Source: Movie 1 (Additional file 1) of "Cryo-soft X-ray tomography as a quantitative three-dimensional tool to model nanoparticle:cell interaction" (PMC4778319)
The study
The authors incubate cultured MCF-7 human breast cancer cells with superparamagnetic iron oxide nanoparticles (SPION; 15 nm average diameter, coated with dimercaptosuccinic acid) and use light, X-ray and electron microscopy to study how the particles and cells interact.

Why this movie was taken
It is the live-imaging part of the study, covering short incubation times. Cells in a glass-bottom dish at 37 °C were stained about 30 min beforehand and washed; filming began when 0.25 mg/ml SPION was added to the medium. Blue: DAPI, nuclei. Red: LysoTracker Red, acidic organelles. White: reflected (back-scattered) light, used to follow SPION aggregates. Single merged panel; each image is a confocal projection of 4 planes, taken every 2.5 min. The paper states a 3 h incubation; the printed clock (h:min:s) runs from 00:00:00 to about 03:27:30. The file has more frames than time points, so images are repeated. Scale bar 25 µm.

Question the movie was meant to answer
Where are the reflective particles and the acidic organelles relative to the cells and their nuclei, and do their position, amount or brightness change over time?

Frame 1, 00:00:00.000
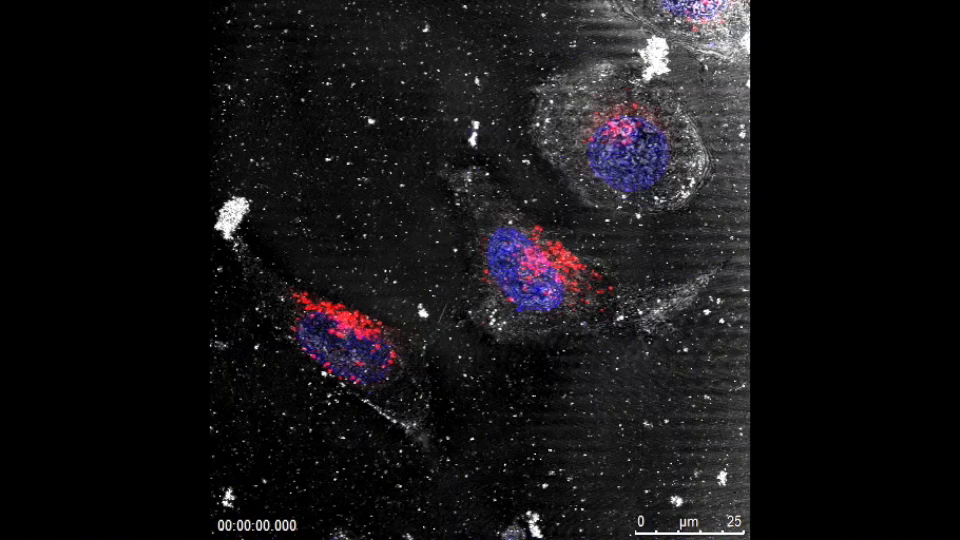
These MCF-7 cells are adherent breast cancer cells that sample their surroundings by endocytosis. In such cells, captured material generally passes through endosomes into late endosomes and lysosomes, which V-ATPase proton pumps acidify and dynein gathers along microtubules near the nucleus. LysoTracker accumulates where pH is low, so it reports this acidic endpoint. The experiment asks whether SPION reach it. The DMSA coat makes the particles negatively charged, and single 15 nm particles are too small to resolve, so the distinct reflective spots are probably aggregates. In earlier work on these cells and particles, aggregates under about 200 nm entered through clathrin-coated vesicles and larger ones by macropinocytosis (PMC4403785).

At the start, the acidic compartment is already polarized: in the central and elongated cells, LysoTracker-positive vesicles crowd one side of the nucleus, with a few scattered around it, while the rounder cell has a smaller, dimmer cluster. Vesicles overlapping DAPI probably lie above or below the nucleus, since four planes are projected together. The nuclei are smooth-edged and interphase-like.

SPION aggregates are mostly outside the cells, as fine specks throughout the field and several larger clumps, one at the tip of the elongated cell's process. Some bright spots lie over the central cell's margin, but surface attachment and uptake cannot be distinguished here. A strong reflective haze covers the rounder cell at this moment, so reflection over its acidic vesicles cannot yet be read as cargo.

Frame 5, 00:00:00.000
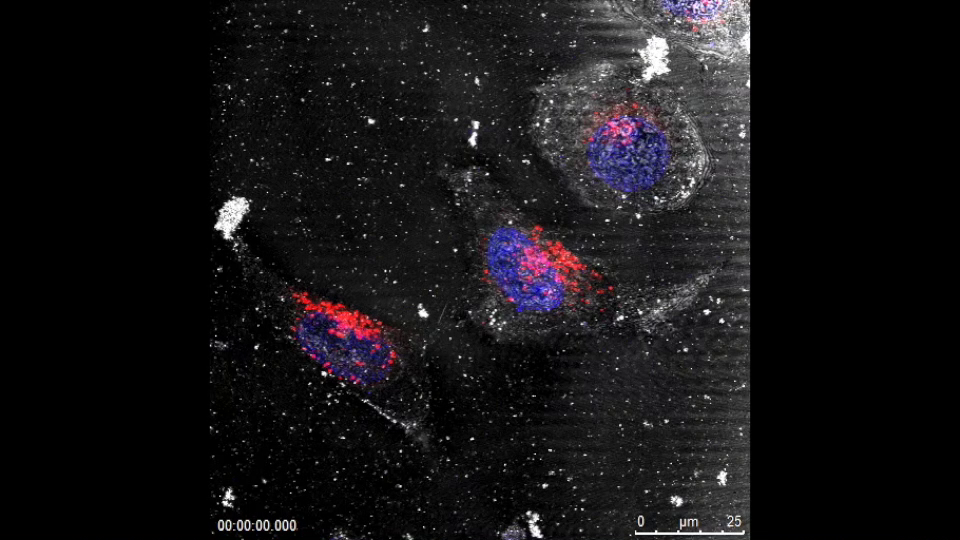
No biological time passes here: the clock still reads zero and the same image is repeated, so the unchanged vesicles and particles tell us nothing about whether lysosomes are moving or SPION are being taken up.

The rounder cell does add to the baseline. Its bright reflective spots gather along the margin on the far side of the nucleus from its LysoTracker cluster, so any SPION there are still well apart from most of the acidic compartment. They could be aggregates stuck to the surface, early endosomal cargo or simply reflective cell structure. Within its acidic cluster, one LysoTracker signal forms a small ring over the nucleus, which may be an enlarged vesicle labelled at its rim or several small vesicles grouped around an unlabelled centre.

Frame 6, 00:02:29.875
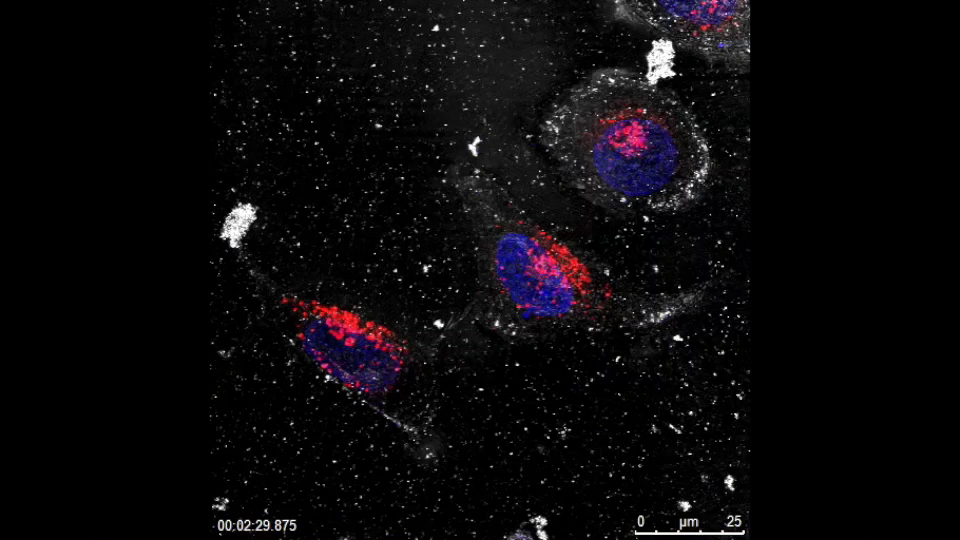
Over these first two and a half minutes, the acidic vesicles rearrange locally while the cells hold their perinuclear organization. In the central and elongated cells, individual LysoTracker spots change their arrangement, yet the clusters stay on the same side of each nucleus. This fits short microtubule-based movements and jostling around a stable, probably dynein-maintained, position. All three nuclei and the elongated cell's clump shift together by about 2 µm, so this is field drift, not migration. The fine reflective specks between cells are almost all replaced, so most are probably suspended particles passing through the imaged planes.

In the rounder cell, the acidic cluster over the nucleus looks brighter and denser, and the small ring is no longer distinct, which weakens the single enlarged vesicle reading. Vesicles may have gathered there, but the reflective haze also dropped and nuclear texture changed, so a focus difference could explain it and acidification cannot be inferred.

This cell's reflective spots now stand out along much of its margin, not just the far side as I stressed earlier. SPION may be binding the surface, though clearer contrast could reveal spots already there. The acidic clusters show no clear reflective cargo.

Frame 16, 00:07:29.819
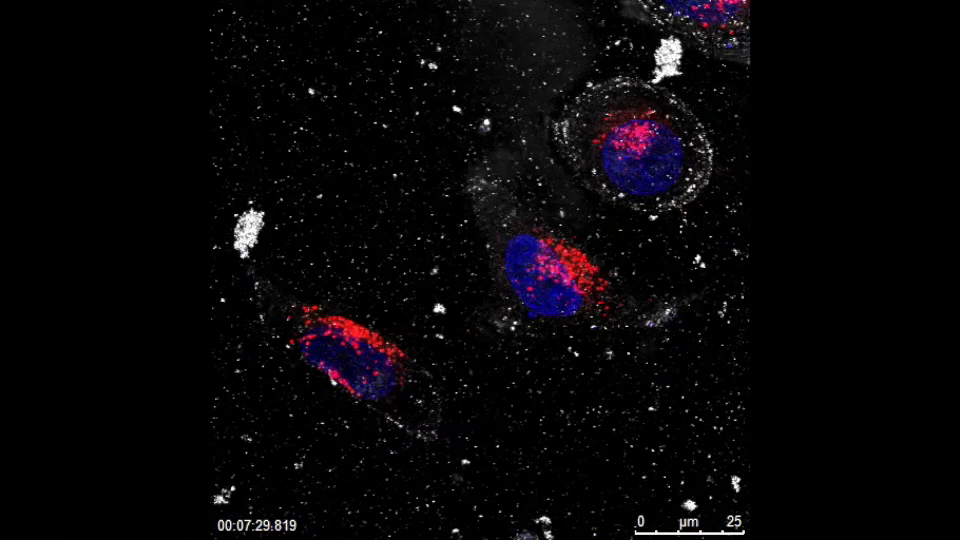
The elongated cell begins to take up the distance to the clump at one process tip. After allowing for drift, the gap between nucleus and clump closes by about 2 µm, mostly because the clump comes toward the cell body; the nucleus shifts about 2.5 µm, largely sideways to that line. Pulling through the process is a plausible cause. The opposite tail dims and seems to shorten, which could be retraction or the loss of faint reflection with focus.

Its acidic vesicles travel with the nucleus and pack into a narrower band on the usual side, while others bunch along the opposite nuclear edge. One bright reflective aggregate lies beside this second group, but side-by-side signals in a projection do not establish SPION inside a lysosome.

In the rounder cell, reflective spots now trace nearly the whole margin, supporting peripheral enrichment more strongly, whether as bound SPION or as membrane reflection. LysoTracker vesicles spread into a clearer arc beside the nucleus. Most of the acidic cluster remains separate from that rim, so bulk delivery is not evident.

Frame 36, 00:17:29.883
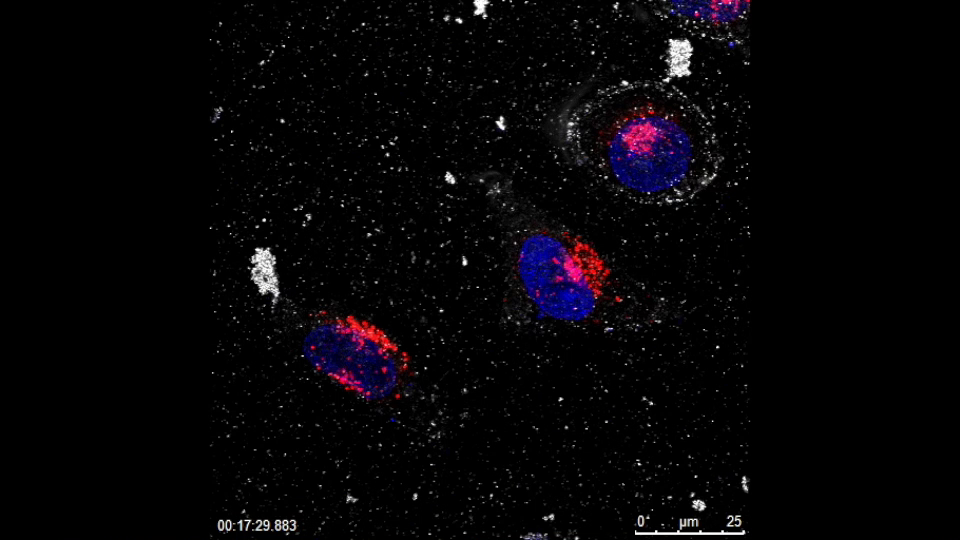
The elongated cell appears to haul in the large aggregate at its process tip, so this clump is probably held by the cell rather than the glass. After allowing for drift, it comes about 10 µm closer to the cell body, creeping at first and moving about 7 µm in the last two and a half minutes. The clump beside the rounder cell makes no such jump, so flow alone is unlikely. A faint process still links clump to cell; actomyosin retraction or retrograde flow is my best guess. This is capture and transport along the outside, not yet uptake.

The reflective aggregate beside the elongated cell's second vesicle group was gone by the next time point, weakening any case for delivery there.

In the central cell, acidic vesicles gradually gather into a tighter cluster beside the nucleus, which fits net dynein-driven inward movement. The rounder cell's cluster changes little in spread, and its reflective rim persists without visibly merging with it.

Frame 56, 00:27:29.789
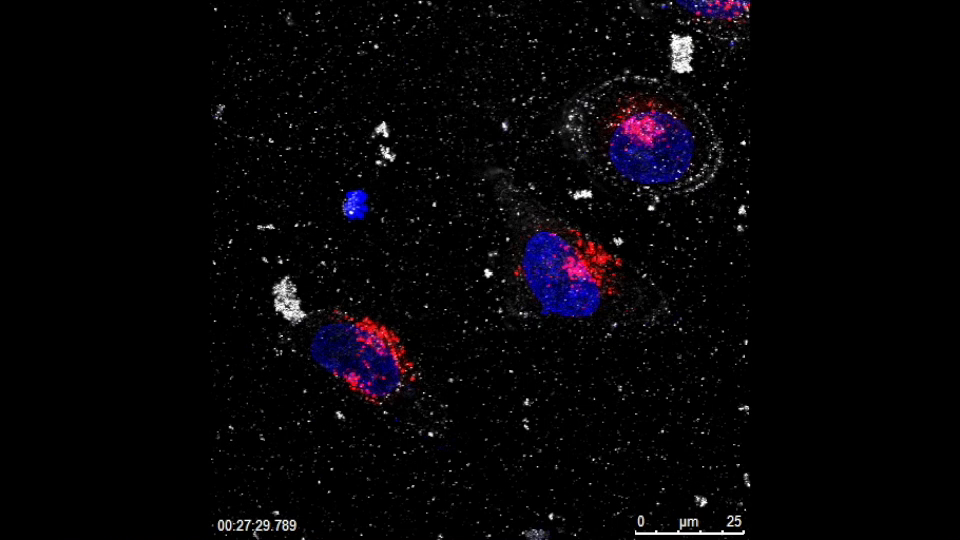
The elongated cell keeps drawing in the large reflective aggregate, now at a steady pull instead of the earlier jump. After allowing for drift, the gap to the nucleus closes by about 8 µm at roughly 0.8 µm/min, slowing at the end, while the nucleus barely moves. The process between them shortens until the clump abuts the cell margin. That pace fits retrograde actin flow or actomyosin retraction of an adhesion-held clump. The clump remains intact and the acidic vesicles do not extend to meet it, so this is still handling at the surface, without visible engulfment.

The central cell's acidic cluster loosens slightly, so the gathering I noted is not yet a steady inward trend; the rounder cell's keeps its spread. The rounder cell's rim persists but is thinner and more continuous, leaving membrane reflection a real alternative to bound SPION.

A small, lobed, intensely DAPI-positive body without LysoTracker appears abruptly between cells; it is probably condensed nuclear debris from a dead cell drifting into focus, and no visible cell here has died.

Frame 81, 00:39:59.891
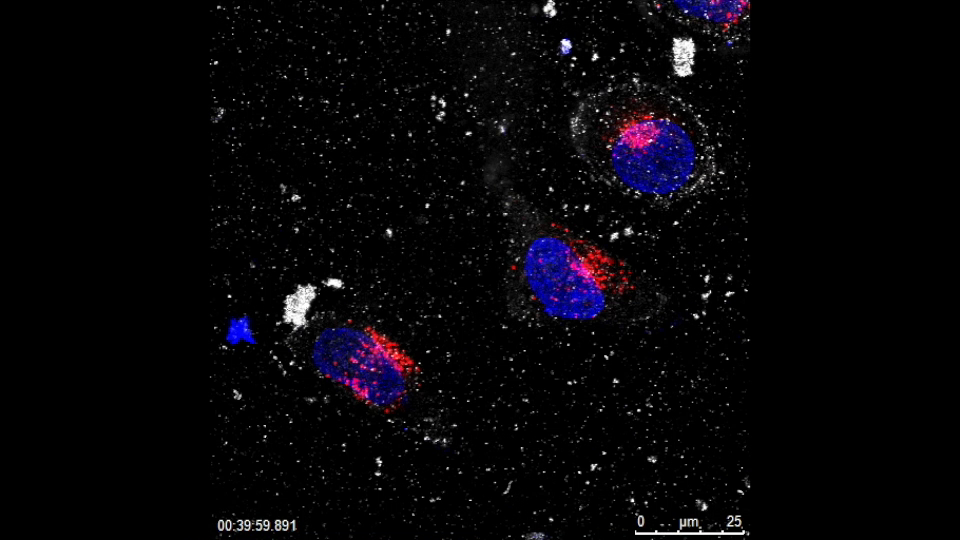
The elongated cell's pull on its aggregate stalls, then gives way to handling at the margin. The clump holds almost still against the cell for about ten minutes, then pivots by roughly 50° in the last two and a half, with its cell-facing end staying near the margin. A faintly reflective fringe spreads beside its base, so a protruding lamella pushing on a clump anchored at one end is my best guess. Flow could add to this, though the clump by the rounder cell does not turn. No engulfment is visible.

The rounder cell begins to differ from its neighbours: fine bright reflection over its acidic cluster rises to about 4 to 5% of the cluster's area, against about 1% over its nucleus. SPION arriving at acidic organelles would fit, and earlier electron microscopy found these particles in MCF-7 vesicles after half an hour (PMC4403785). Surface particles and organelle reflection remain possible, and the excess is still small. The other two clusters show no sustained excess. The rounder cell's rim fragments, while the central cell's vesicles loosen a little.

The DAPI-dense body tumbles roughly 40 µm past the clump without being captured, which fits loose debris carried by the medium.

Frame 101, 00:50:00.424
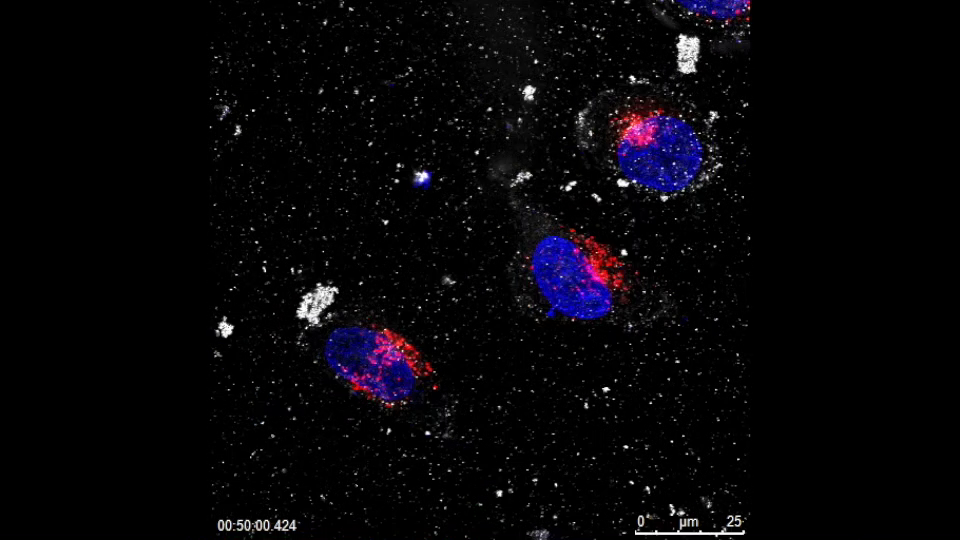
The elongated cell now carries its large aggregate along rather than reeling it in. After allowing for drift, its nucleus shifts about 1 to 1.5 µm toward the tail and the clump follows by about 3 µm, tilting further, while a smaller aggregate nearby disappears. That contrast supports adhesion to the cell margin, probably coupled to cortical actin. The clump stays whole, with no visible engulfment.

The rounder cell's acidic cluster starts to slide off the nucleus: most of its LysoTracker signal overlapped DAPI before, and about a third now lies beside it. Fine bright reflection over the cluster also rises, to about 8% of its area against 2% over the nucleus. That is a modest local enrichment of possible SPION, although depth may change as the cluster moves. The rim breaks into coarser patches, and one bright aggregate stays beside the nucleus, favouring surface-bound SPION for that spot, though endosomal cargo remains possible. The elongated cell's vesicles spread over the nucleus without a comparable increase.

The DAPI-dense debris leaves the field, while a second DAPI-positive body travels about 45 µm joined to a reflective aggregate, suggesting that particles and DNA-containing debris stick together. A small DAPI-positive bud persists at the central nucleus; adhered debris or a micronucleus could explain it.

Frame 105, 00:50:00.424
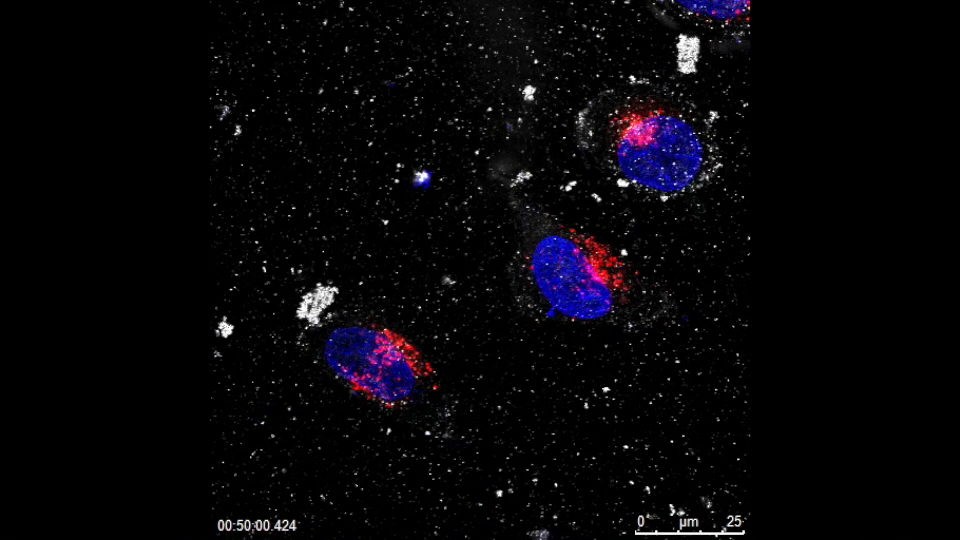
The system did not advance: the clock still reads 50 minutes and the same image is held, so the unchanged vesicles and aggregates say nothing about whether transport or uptake has paused.

As a 50-minute baseline, large SPION aggregates and acidic organelles remain separate. Fine reflective specks in the rounder cell are already unevenly placed: per area they are about two to three times as frequent over its LysoTracker cluster as over its nucleus, and the elongated cell's equally labelled vesicles lack this excess. Chance overlap in the projection is therefore less likely, though particles on the overlying membrane or reflective organelles could still give the pattern.

The central cell also extends a faint, tapering process on the side away from its main acidic cluster, toward the rounder cell's side of the field, and a small aggregate lies next to its tip. This resembles the elongated cell's earlier contact with its clump, but one time point cannot separate adhesion from chance proximity; movement of the aggregate with the process would support adhesion.

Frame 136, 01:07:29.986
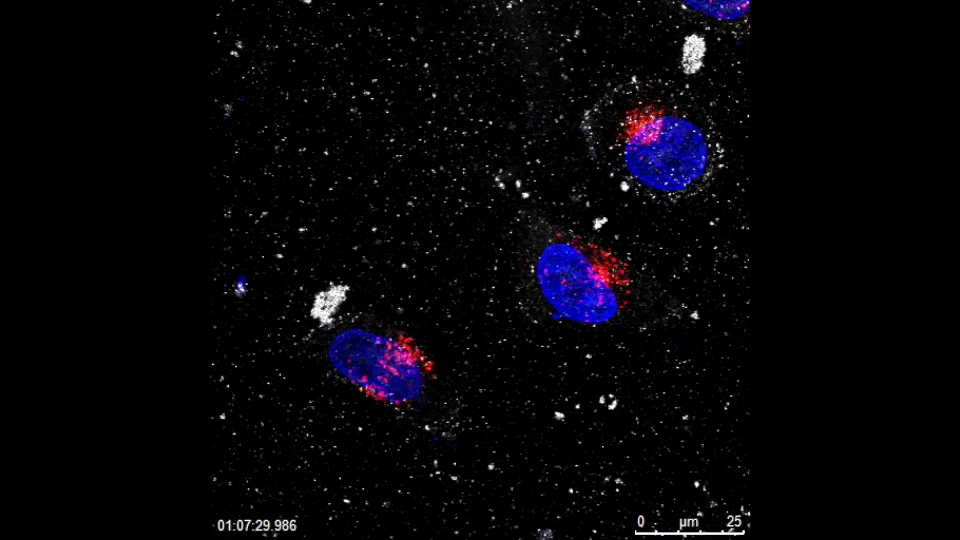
The elongated cell keeps its large SPION aggregate at its margin and slowly repositions it. After allowing for drift, the aggregate moves only about 1.5 µm and ends about 0.5 µm closer to the nucleus; it first tilts further, then turns more upright. That suggests a persistent adhesive tether with weak cortical forces rather than active reeling. The aggregate stays whole, with no visible engulfment.

The rounder cell's acidic cluster continues to slide off the nucleus until only about half its LysoTracker signal overlaps DAPI. Fine bright reflection stays concentrated over it, at about 8 to 9% of its area against 1 to 2% over the nucleus. Because this lasts for seven time points, it is not a brief flicker, and association of small SPION with this compartment gains support. The larger aggregate beside the nucleus also lasts the whole interval and stays separate from the acidic cluster; surface binding or an endosome both fit.

The central cell's process fades and seems to shorten, probably by retraction, though focus may contribute. The aggregate near its tip vanished by the next time point, which argues against firm capture. Its acidic vesicles draw slightly closer together. The DAPI-positive debris and its aggregate drift about 50 µm together, supporting particle–debris adhesion.

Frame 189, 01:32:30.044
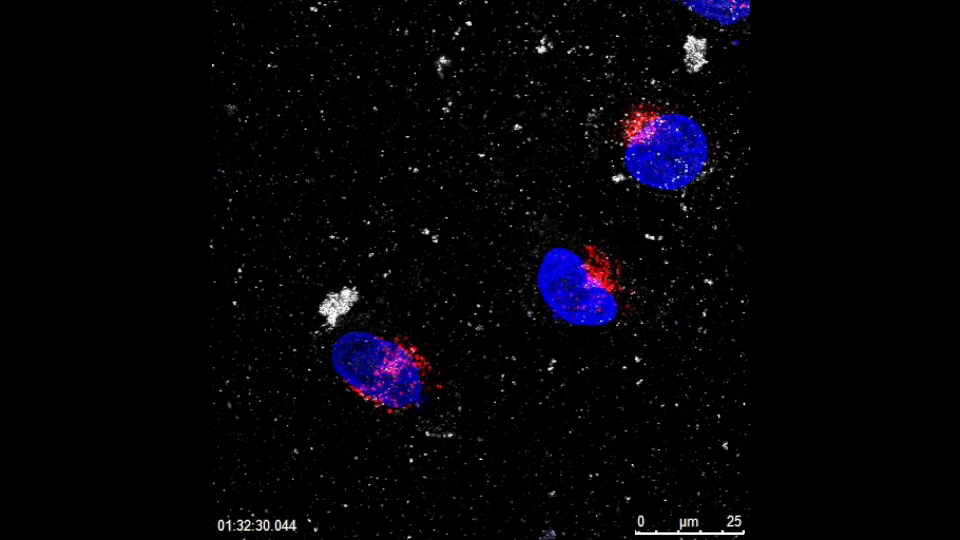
The central cell's nucleus is being reshaped next to its acidic organelles. The edge facing the cluster starts to flatten by about 01:10, and the hollow reaches about 1 µm deep by 01:27 as LysoTracker vesicles crowd into it. It develops over many time points and faces the cluster, so local force is plausible: microtubules and dynein around a juxtanuclear centrosome, or actomyosin, could push or pull on the envelope. The central cluster tightens over the same time, so crowded vesicles could contribute. The nucleus shows no fragmentation, so this does not indicate death.

The elongated cell's vesicles keep reshuffling over the nucleus and along its edge, while its large aggregate shifts only about 2 µm and remains outside. That fits a continuing tether without engulfment.

The rounder cell's rim fades, by particle loss or focus, yet fine bright reflection over its acidic cluster holds at about 10% of its area against 1 to 2% over the nucleus. General focus or overlap would not spare one compartment so consistently. The aggregate beside its nucleus cannot be followed continuously. In all three cells nuclear DAPI signal has been climbing while total LysoTracker signal slowly falls, so dye entry and bleaching or dye loss must be considered before reading brightness as physiology.

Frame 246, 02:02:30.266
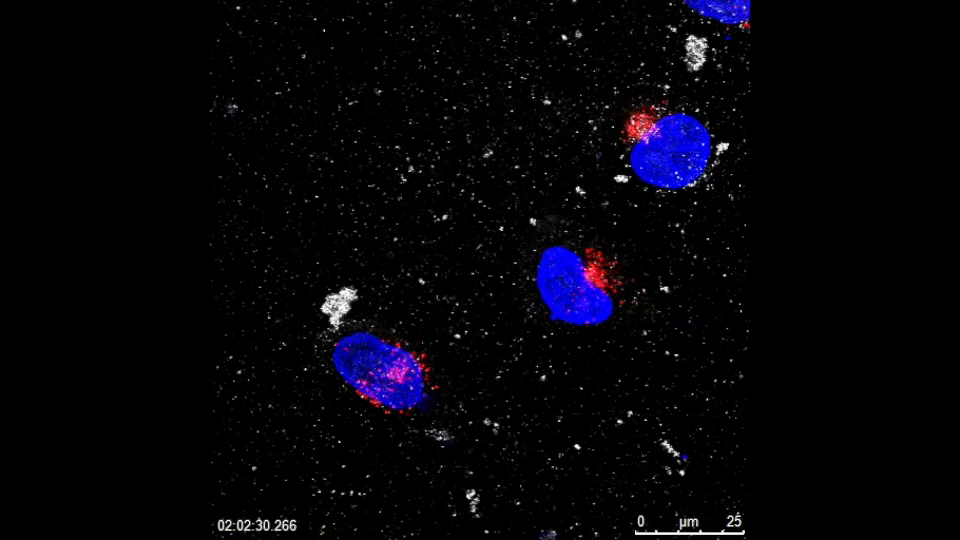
The central cell's nucleus keeps its hollow beside the acidic organelles. The concavity widens while holding a depth of about 1 to 1.2 µm, as LysoTracker vesicles pack more tightly against it. A lasting hollow in a nucleus that otherwise keeps its shape fits sustained local cytoskeletal force or steric crowding. The rounder cell's vesicles also gather into a compact cluster lying mostly beside the nucleus, which flattens slightly beside them at the end.

Fine bright reflection over that cluster rises again, from about 10% to about 17% of its area, while the nucleus stays near 1%. LysoTracker signal falls over the same period, so bleed-through from a brighter label cannot explain it. Progressive accumulation of SPION in or near acidic organelles is now the best reading, although the cluster's compaction and move off the nucleus may contribute, and the projection cannot show whether particles are inside. The central and elongated clusters stay at about 1 to 3%.

The elongated cell's large aggregate keeps its place at the margin, its cell-facing end narrowing, which fits a tether without visible engulfment. The rounder cell's juxtanuclear aggregate now recurs in nearly the same place, supporting attachment, though an endosome is not excluded.

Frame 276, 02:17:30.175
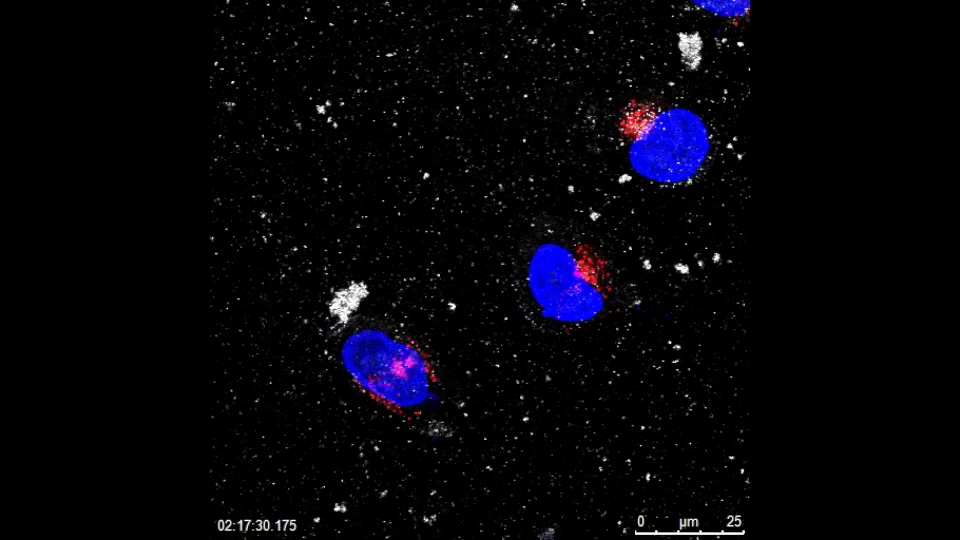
The central cell's nucleus is still dented beside its acidic organelles, and the dent fluctuates: it deepens to about 1.5 µm near 02:07, then returns to about 1 µm, ending as a narrow notch with LysoTracker vesicles crowding its mouth. The elongated cell's nucleus keeps a much shallower dent, about 0.5 µm, while vesicles overlying it gather into a compact group. Cytoskeletal force around a juxtanuclear centrosome is plausible, although neither microtubules nor centrosome is labelled and crowded vesicles could contribute.

The elongated cell creeps about 2 to 3 µm toward the central cell after allowing for drift, and its large SPION aggregate follows nearly in step, strengthening the case for adhesion. The clump stays whole outside the nuclear region, without visible engulfment.

In the rounder cell, fine bright reflection keeps rising over the acidic cluster, to about 24% of its area, while the nucleus stays near 1%. The cluster now lies almost entirely beside the nucleus. SPION delivery to this compartment deserves real weight, though surface particles or intrinsic organelle reflection remain possible. The juxtanuclear aggregate also persists, separate from that cluster.

